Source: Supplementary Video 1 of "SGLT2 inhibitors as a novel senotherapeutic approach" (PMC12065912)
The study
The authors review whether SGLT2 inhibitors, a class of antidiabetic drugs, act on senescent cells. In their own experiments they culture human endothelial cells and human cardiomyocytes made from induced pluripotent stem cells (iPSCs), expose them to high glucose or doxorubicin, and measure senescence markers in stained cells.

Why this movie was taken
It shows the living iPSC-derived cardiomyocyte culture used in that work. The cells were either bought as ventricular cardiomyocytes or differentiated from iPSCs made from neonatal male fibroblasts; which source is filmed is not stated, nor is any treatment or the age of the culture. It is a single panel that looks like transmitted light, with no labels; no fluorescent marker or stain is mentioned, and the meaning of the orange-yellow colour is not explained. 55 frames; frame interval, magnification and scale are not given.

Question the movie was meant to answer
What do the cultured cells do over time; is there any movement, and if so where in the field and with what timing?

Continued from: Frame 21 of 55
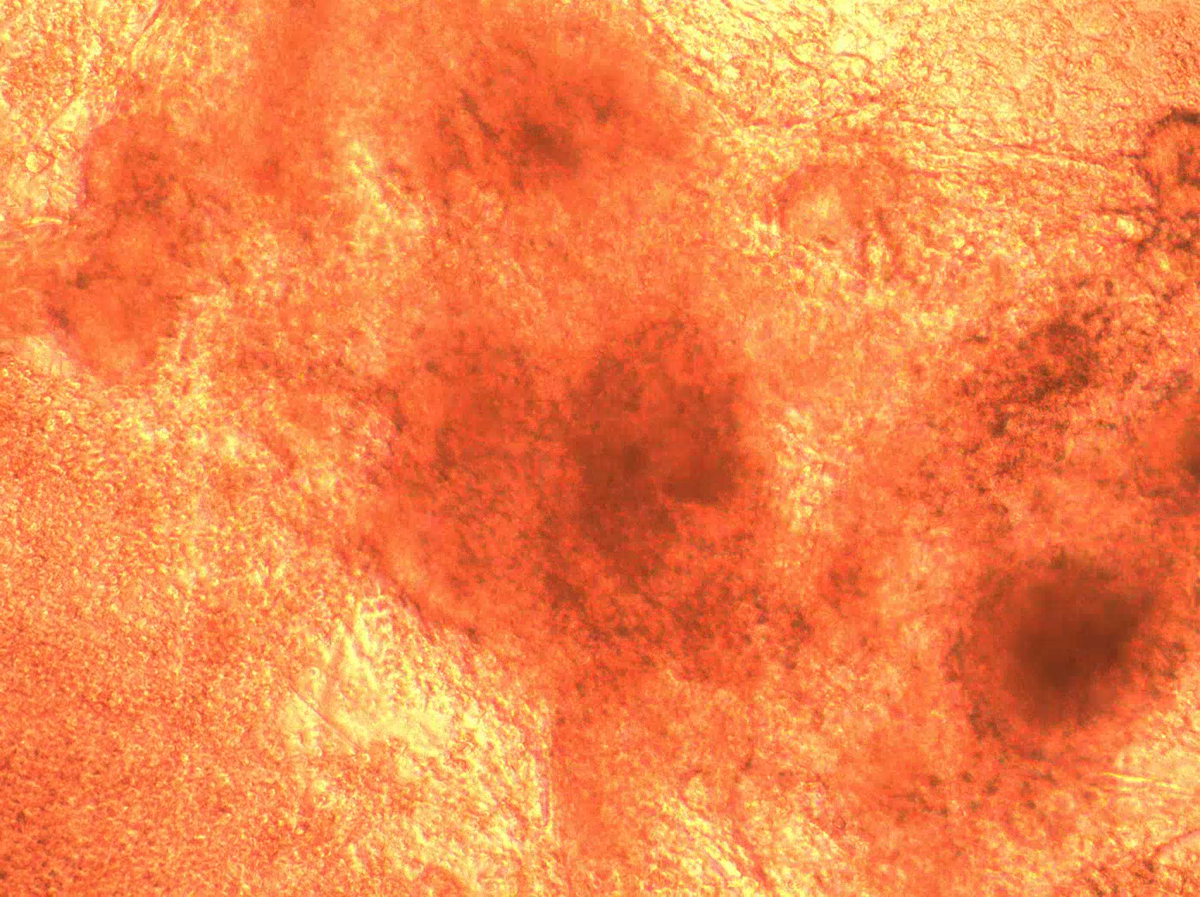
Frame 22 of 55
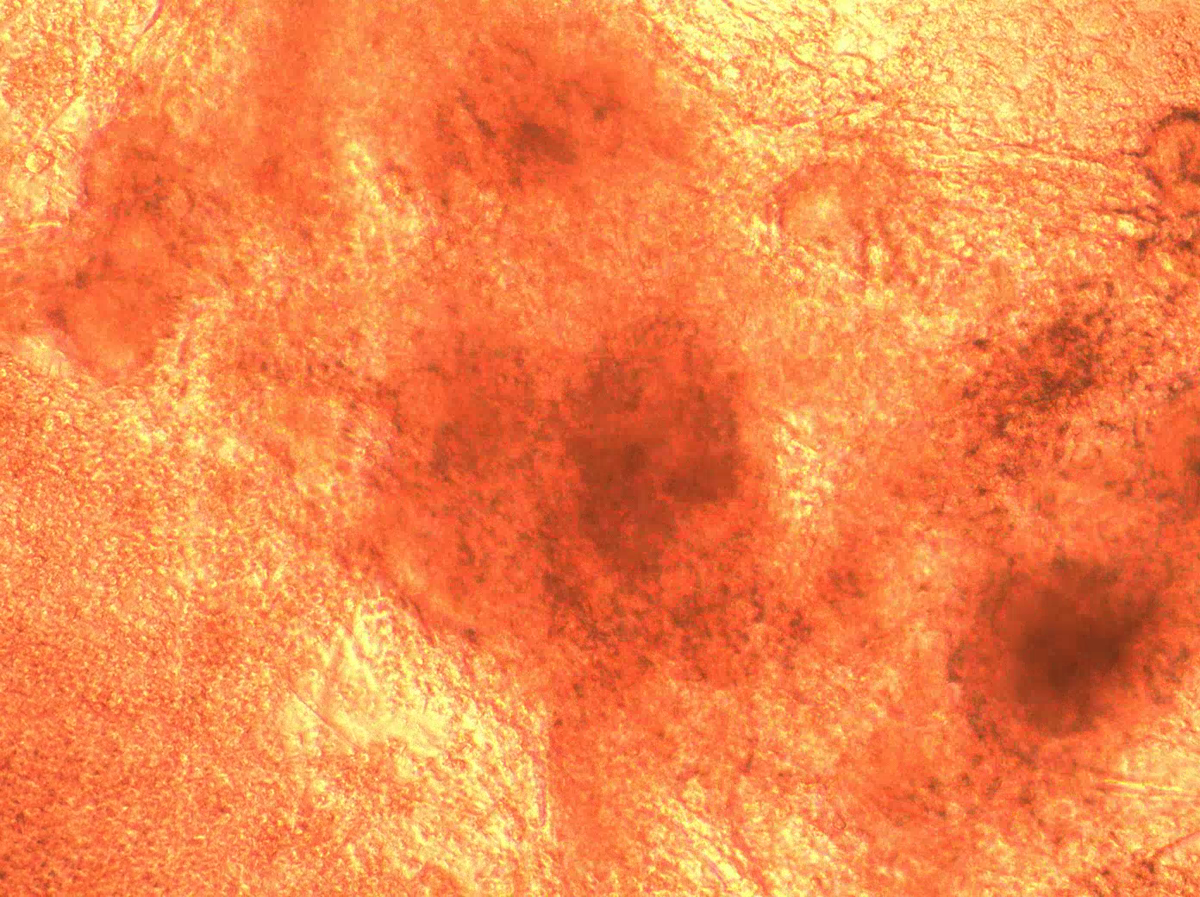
The cardiomyocytes have passed the peak of the second beat and begun to relax. The edge mound's core moves back outward and down, the ring-like structure at the margin shifts outward with it, and the dark tissue pulled into view beyond the edge mound partly withdraws. The central mound's core, left flank and lower border also settle, by a similar share of their excursion. The upper mound's core does not return but moves farther from the edge mound, and the bright patch stays well past its resting place. The distant thin sheet barely moves.

Calcium is probably being cleared and cross-bridges are detaching, letting stretched matrix and neighbouring tissue recoil. The upper tissue lags, as it did in the first beat: it may have been activated later, may clear calcium more slowly, or may be held by contracting cells outside the view. The withdrawal is partial, so the tissue is not yet back at rest.

Peak shortening fell near frame 10 in the first beat and near frame 21 now, eleven frame steps apart, the same spacing as the onsets. The two beats therefore share both their interval and their internal order.

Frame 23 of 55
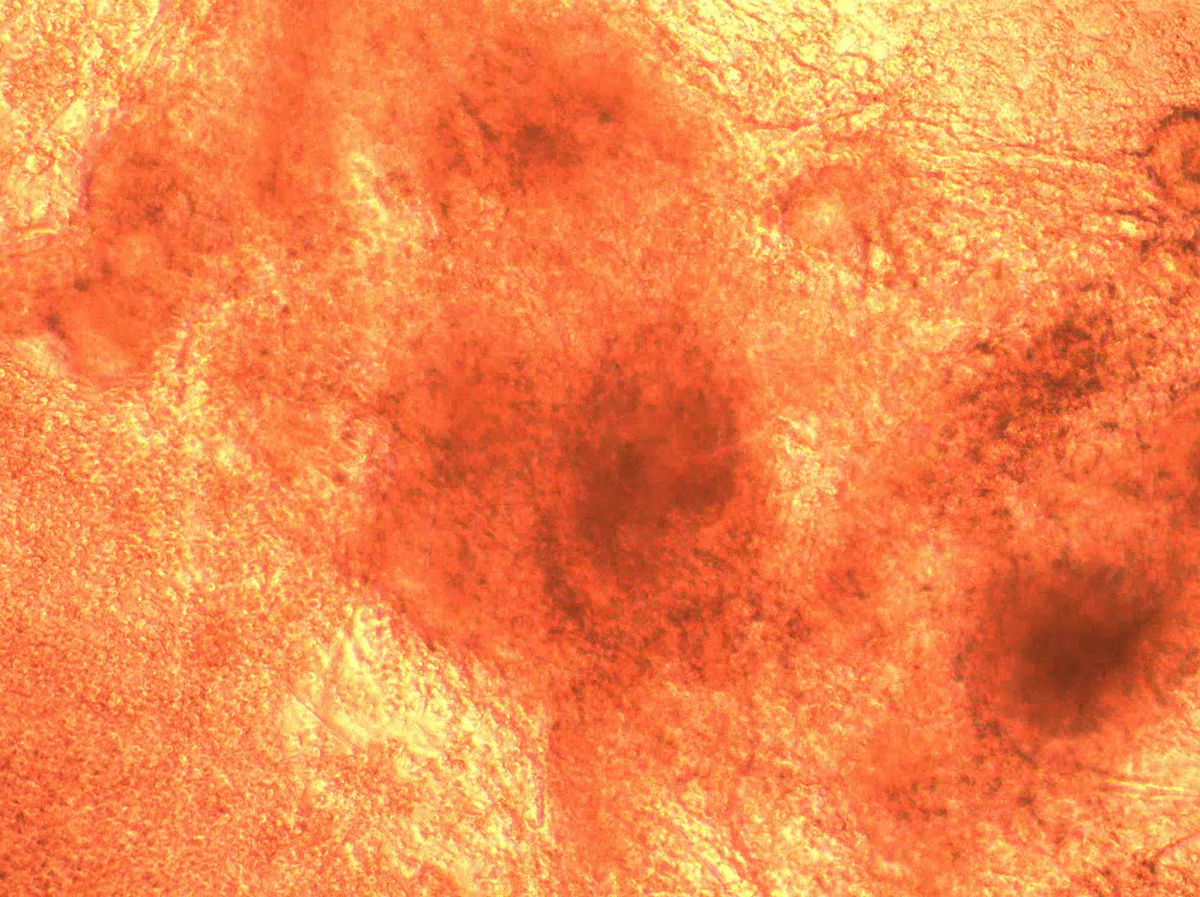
The cardiomyocytes complete nearly all of their relaxation from the second beat in this one step, across the whole thick tissue. The central mound's dark core, left flank, lower streak and border with the thin sheet settle downward, away from the upper mound. The edge mound's core and the marginal ring move outward, and the upper mound and bright patch return from beyond their resting places. Regions move in different directions toward their own starting points, so this is recoil rather than drift of the culture.

The tissue is now close to the layout it held before the beat. Probably calcium has fallen enough for most cross-bridges to detach, so that the elasticity of cells and matrix sets the shape again. The return took about two steps after the peak, in keeping with the first beat. The upper tissue's late outward pull has also gone, so whatever held it, delayed activation, slower local calcium clearance or tension from outside the view, ended within a step of the edge mound's release. The streak's sharper texture may mean slower motion or a change in focus. A steady position would confirm full rest.

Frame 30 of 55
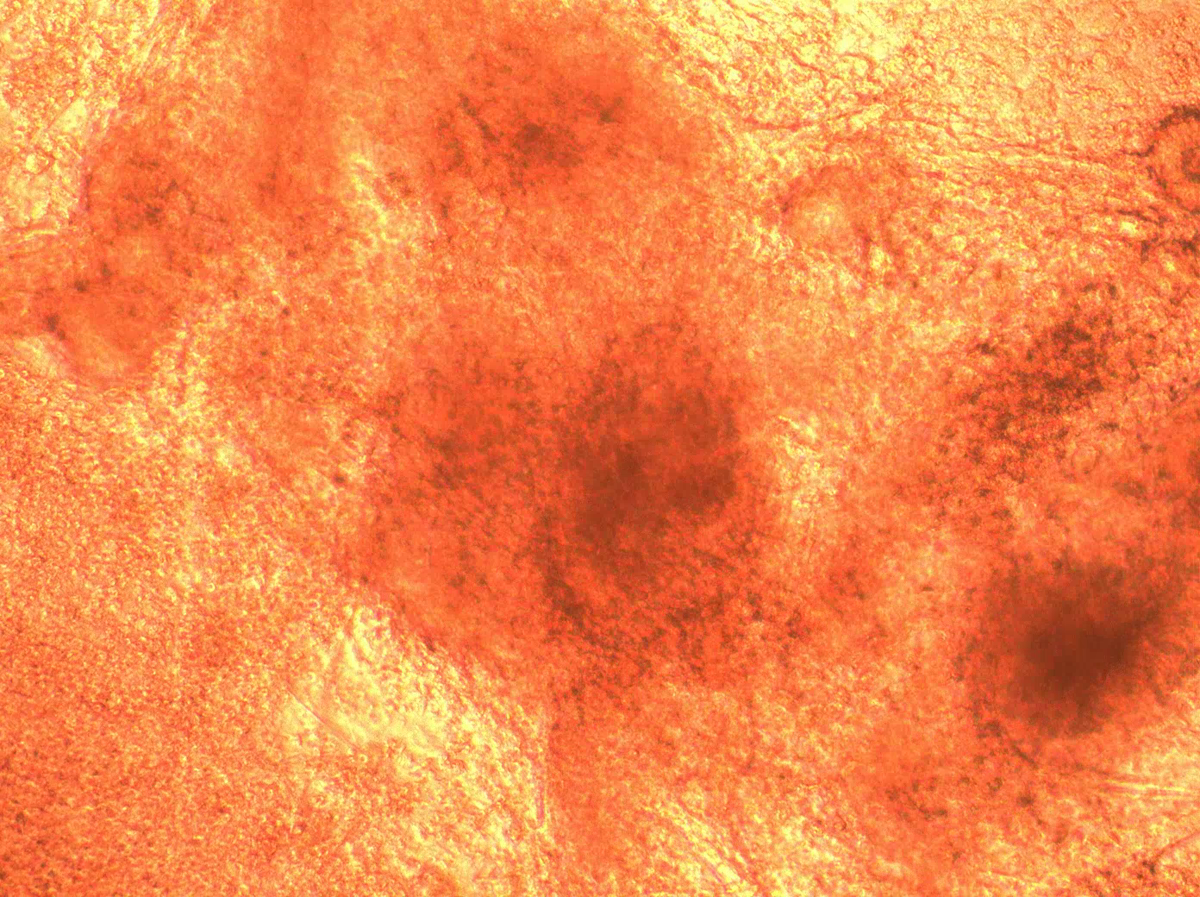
The cardiomyocytes finish relaxing from the second beat and then stay at rest, with no third contraction by the end of this interval. The central mound's core, its lower streak and its border with the thin sheet keep their places, as do the upper mound's core and the ring-like structure at the margin. Any further outward easing of the edge mound is slight. The fine oblique texture that gradually sharpens in the central mound should not be read as sarcomere striations or a twitch, because no landmark moves with it; video compression restoring detail in still tissue is the likely cause.

The mounds have settled into nearly the same layout as after the first beat, so the shortening is largely elastic and reversible. Calcium is probably low again, with pacemaker-like currents carrying some cells toward threshold. Some dark tissue is still visible beyond the edge mound, so its presence alone is a poor sign of incomplete recovery. If the earlier spacing of eleven frame steps holds, the next beat should begin within a frame or so, which would test regularity.

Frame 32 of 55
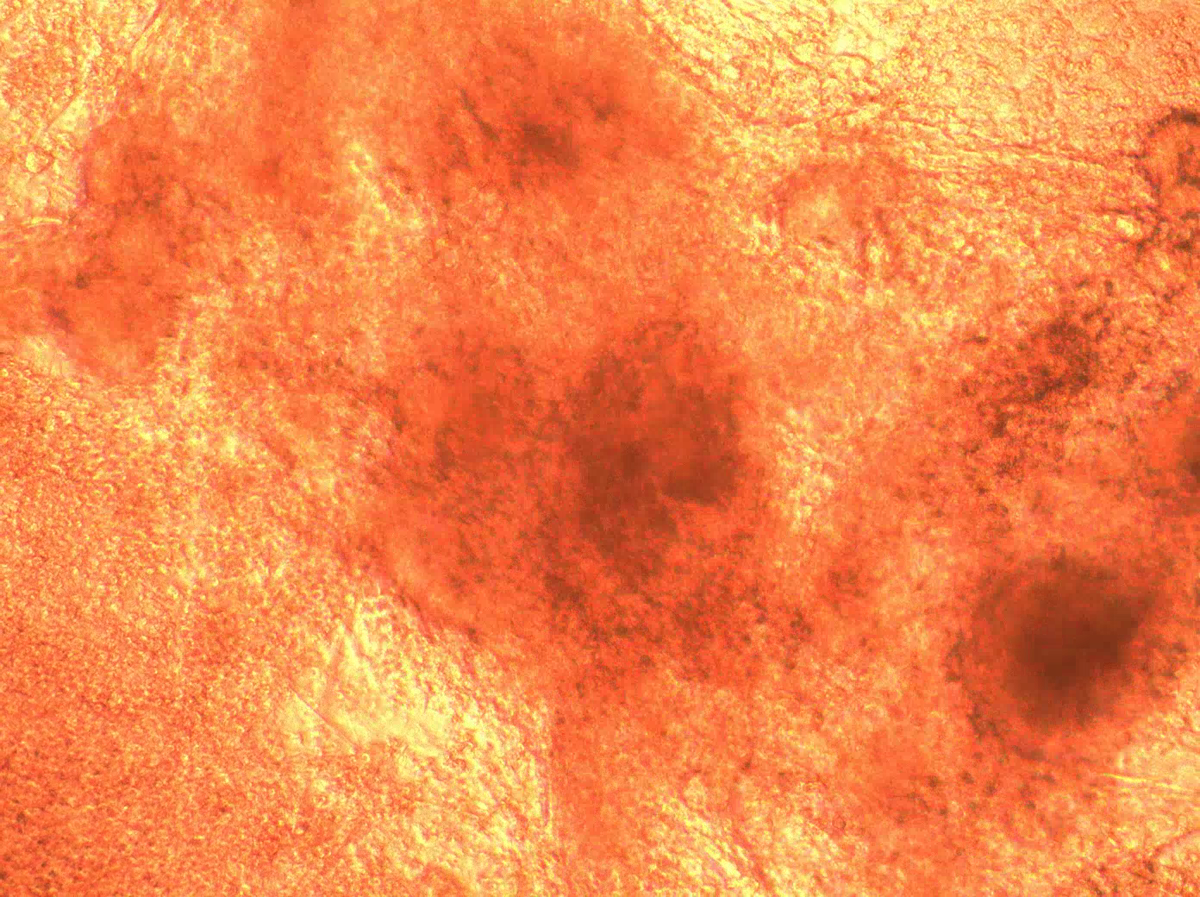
The cardiomyocytes contract a third time, when the earlier beats predicted. At frame 31 the upper mound's core and the bright patch are already moving toward the edge mound, while the strand below the edge mound rises toward it. In the next step the pattern turns over: the edge mound's core moves toward the central mound and upward, the granular cluster and marginal ring follow inward, dark tissue is drawn into view beyond it, and the central mound rises. The upper mound's core and bright patch reverse and draw away from the edge mound. The distant thin sheet stays nearly still.

Visible onsets now fall at frames 9, 20 and 31, eleven steps apart each time. That favours spontaneous, regular beating, probably driven by one dominant pacemaker region through gap junctions, although unmentioned electrical pacing would look alike. The two-stage pull has occurred in all three beats, so it belongs to this tissue: perhaps activation spreading from the edge mound's side, perhaps a fixed imbalance of strength and anchorage. The edge mound's smoother, rounder outline probably reflects compaction, or motion blur and lost focus. Relaxation is not yet visible.

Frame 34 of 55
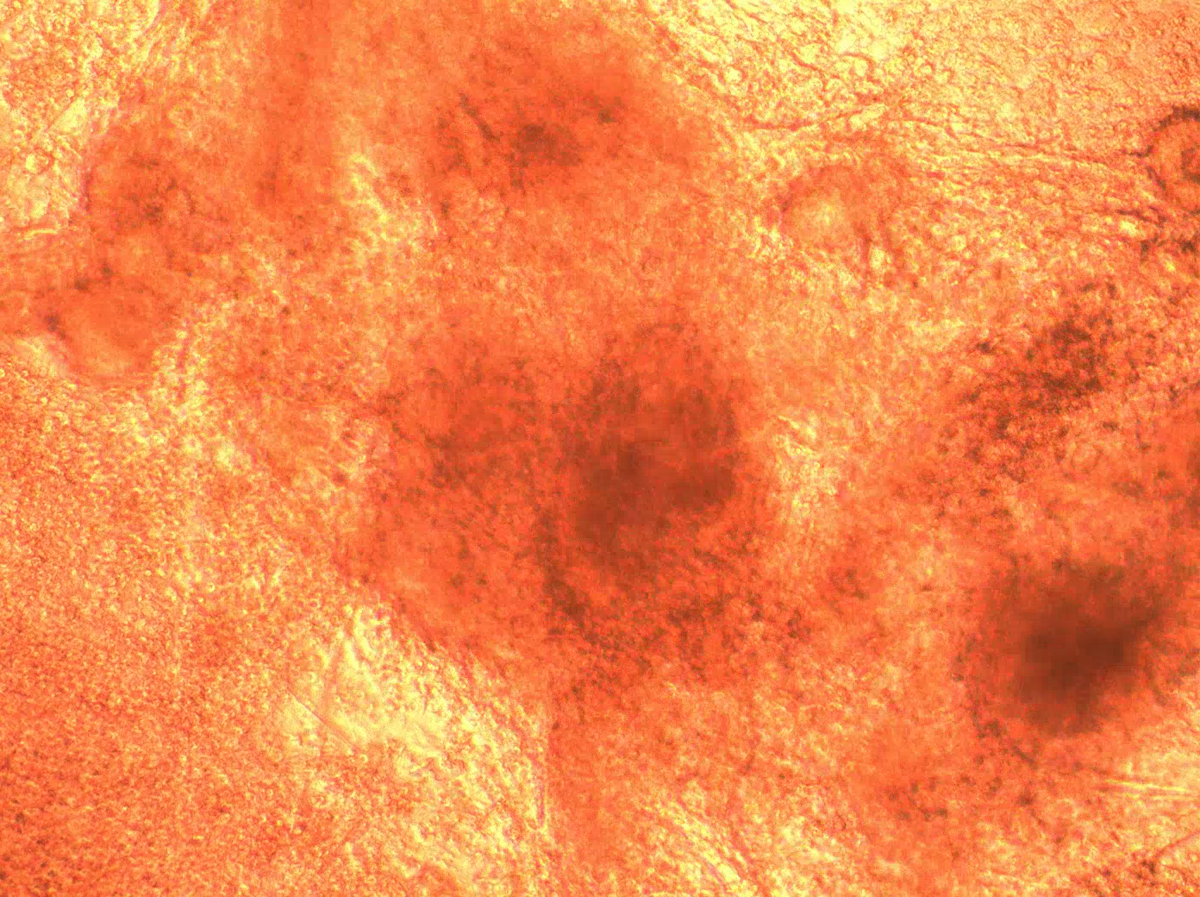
The cardiomyocytes relax from the third beat, which peaked near frame 32, and are almost back at rest by the end of this interval. In the first step the edge mound's core starts outward and down, the marginal ring eases outward, and the dark tissue beyond the edge mound withdraws, while the upper mound's core moves slightly farther from the edge mound. In the second step the upper mound and bright patch return and the central mound's left flank drops a long way to its resting place. The distant thin sheet barely moves.

Probably calcium is being pumped back into the sarcoplasmic reticulum and out of the cells, so cross-bridges detach and the loaded tissue recoils. The edge mound again lets go before the upper tissue, as in the first two beats, which fits later activation or slower relaxation above, or a continuing pull from beyond the view.

The visible peaks, near frames 10, 21 and 32, are eleven steps apart each time, as are the onsets. A steady pacemaker region, or unmentioned electrical pacing, could set this rhythm. The streak below the central mound sharpens as in earlier recoveries, perhaps as the mound slows or returns to focus.

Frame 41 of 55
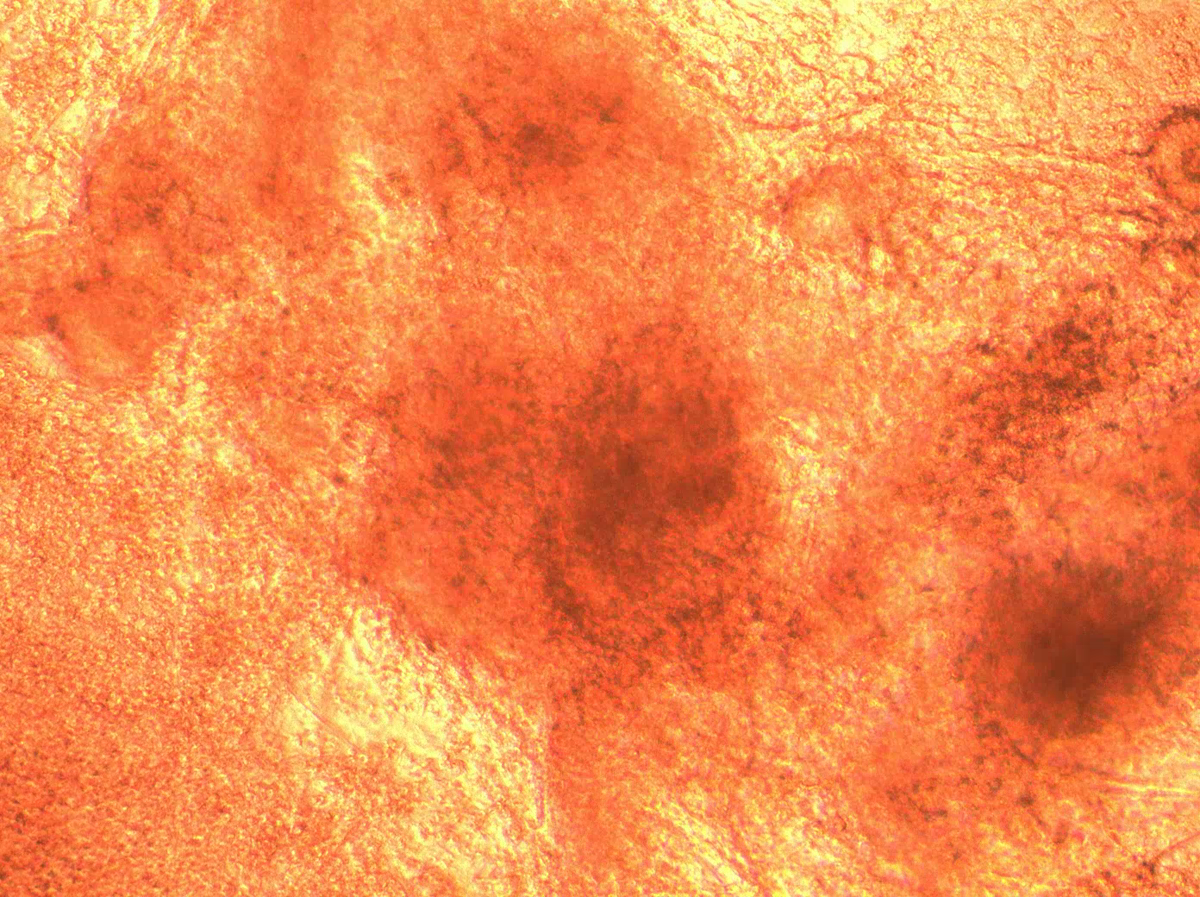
The cardiomyocytes finish recovering from the third beat and then rest, with no fourth contraction visible by the end of this interval. The edge mound's dark core may ease slightly outward at first, then holds its place, as do the upper and central mounds, the marginal ring and the border with the thin sheet. The tissue returns to nearly the same layout as after the earlier beats, so three contractions have left no obvious lasting displacement.

This is most likely diastole: calcium pumps have probably lowered cytosolic calcium, few cross-bridges remain attached, and the tissue's elasticity maintains its shape while pacemaker-like currents bring some cells toward threshold. Again the culture spends more of each cycle at rest than visibly moving.

The image brightens slightly and evenly in the last step, thin sheet included, without the mounds converging, so this is probably lighting or exposure rather than a twitch. If the eleven-step rhythm holds, the next onset should fall near frame 42 and the peak near frame 43; a clear delay would weaken the case for a steady pacemaker.

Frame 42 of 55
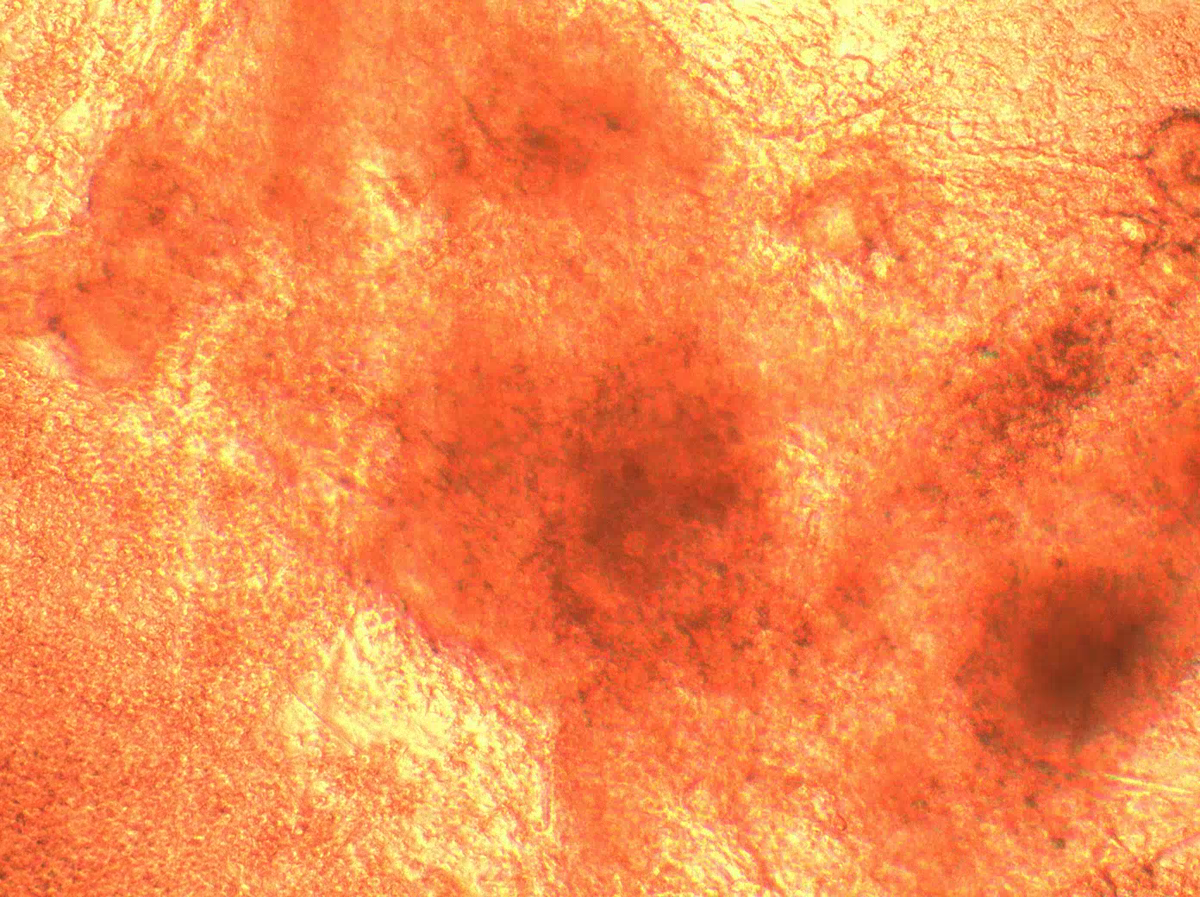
The cardiomyocytes begin a fourth contraction, at the time the earlier rhythm predicted. In one frame step the upper mound's core, the bright patch beside it and the central mound's lower border shift toward the edge mound's side, while the granular cluster and marginal ring move slightly toward the edge mound or the centre from the other side, and tissue beyond the edge mound comes inward. This is convergence rather than drift, and the distant thin sheet again stays nearly still.

The edge mound's core has not moved toward the central mound, so this is the same early phase that opened all three previous beats. Since tissue is drawn toward the edge mound while tissue behind the upper mound appears stretched, the side around the edge mound and its bridge is probably shortening first or more strongly. Conduction from that side would explain the order, but stiffness and anchorage could also set it, and mechanics alone cannot place the pacemaker.

Visible onsets now fall at frames 9, 20, 31 and 42, three intervals of eleven steps, which fits regular beating within one-frame sampling. Calcium is probably rising across coupled cells; the peak has yet to be seen.

